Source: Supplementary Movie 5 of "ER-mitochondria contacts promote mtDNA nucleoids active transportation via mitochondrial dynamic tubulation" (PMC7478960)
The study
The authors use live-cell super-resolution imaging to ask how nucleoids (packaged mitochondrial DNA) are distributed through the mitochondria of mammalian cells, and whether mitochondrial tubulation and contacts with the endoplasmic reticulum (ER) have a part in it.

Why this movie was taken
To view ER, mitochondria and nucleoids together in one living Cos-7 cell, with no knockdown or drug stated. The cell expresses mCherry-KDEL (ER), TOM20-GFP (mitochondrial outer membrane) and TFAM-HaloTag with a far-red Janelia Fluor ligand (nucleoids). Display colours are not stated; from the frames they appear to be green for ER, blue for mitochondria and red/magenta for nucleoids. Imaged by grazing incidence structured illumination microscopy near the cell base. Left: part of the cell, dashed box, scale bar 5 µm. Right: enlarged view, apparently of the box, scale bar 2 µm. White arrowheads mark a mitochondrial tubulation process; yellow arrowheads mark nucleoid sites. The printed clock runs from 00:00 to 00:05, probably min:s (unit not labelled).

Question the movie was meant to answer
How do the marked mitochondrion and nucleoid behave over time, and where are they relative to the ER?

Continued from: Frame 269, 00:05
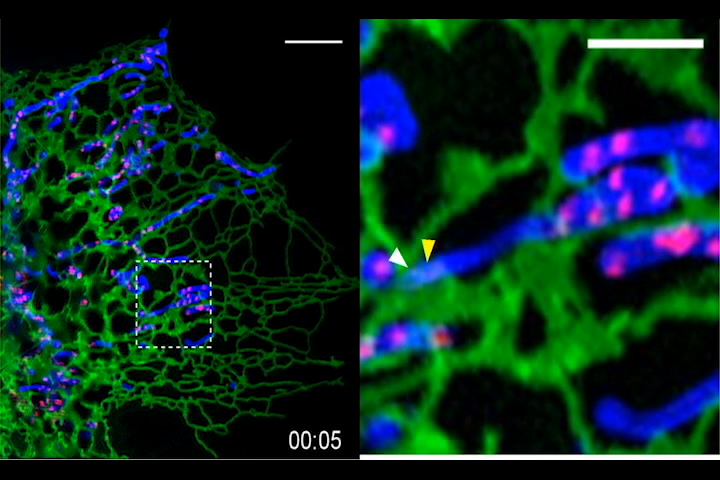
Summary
In this Cos-7 cell, mtDNA is packed by TFAM into nucleoids that stay inside mitochondria, so reshaping a mitochondrion can move its DNA. At 00:00 one nucleoid-rich body ended in a blunt, ER-overlapped tip holding a faint TFAM focus. By 00:01 the tip had extended inward about 2 µm as a thin tubule, with the focus inside it about 0.8 µm behind the leading end. By 00:02 the tip had retracted about 1.4 µm, almost onto the focus, and by 00:03 it had re-extended at a slightly different angle with the focus again trailing. It grew slightly further by 00:04; its bright front held at 00:05, when the focus closed part of the gap. Tip and focus ended roughly 2.3 µm from where they began, while the other nucleoids stayed in the body. If the clock is in seconds, motor pulling along a microtubule is likely, with membrane tension probably aiding retraction; motors and microtubules were unlabelled. No fission of the tubule or fusion with its neighbour was seen.

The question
The movie partly answers it. The marked mitochondrion extends, partly retracts and extends again, and a single nucleoid signal moves with it each time, close to the tip when the tubule is short and behind it when extended. ER overlaps the site where the tubule starts, and then its base, at every time point, and also overlaps or touches the tip throughout. Its relation to the nucleoid varies: overlapping at 00:00, little at 00:01 to 00:03, overlapping again at 00:04 and 00:05. ER therefore marks the tubule's base and tip more consistently than the nucleoid. Tethering, or a causal role for ER, is not shown: this is one event, sampled six times, amid dense ER, and nucleoid identity is inferred between samples.

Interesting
The nucleoid's distance from the tip opens to about 0.8 µm in both extensions, nearly closes on retraction, and narrows to about 0.5 µm at 00:05. It may be loosely held to inner membrane, or swept along with the matrix while outer membrane is pulled ahead; such decoupling occurs in about a fifth of tubules in other COS-7 work [PMC10998583]. I am fairly sure of the gap, but not of its cause. Faster imaging with inner-membrane and inert matrix markers would help.

The first tubule retracted although ER touched its tip; the second held with ER overlapping it. ER contact may be insufficient to anchor a tip, or contacts may differ in strength. Confidence is low with two extensions. Labelling microtubules, and using contact-site reporters or tether knockdown, would test this.

The parent body's outer nucleoids shift toward the tubule at 00:04, and by 00:05 TFAM signal stretches to its neck, as if contents were being drawn in. TOM20 signal at the body's far bend drops at 00:04 and largely recovers at 00:05. ER crosses that bend throughout, so contents sliding round it looks likelier than fission. Confidence is low; Drp1 imaging and matrix photoactivation would distinguish them.

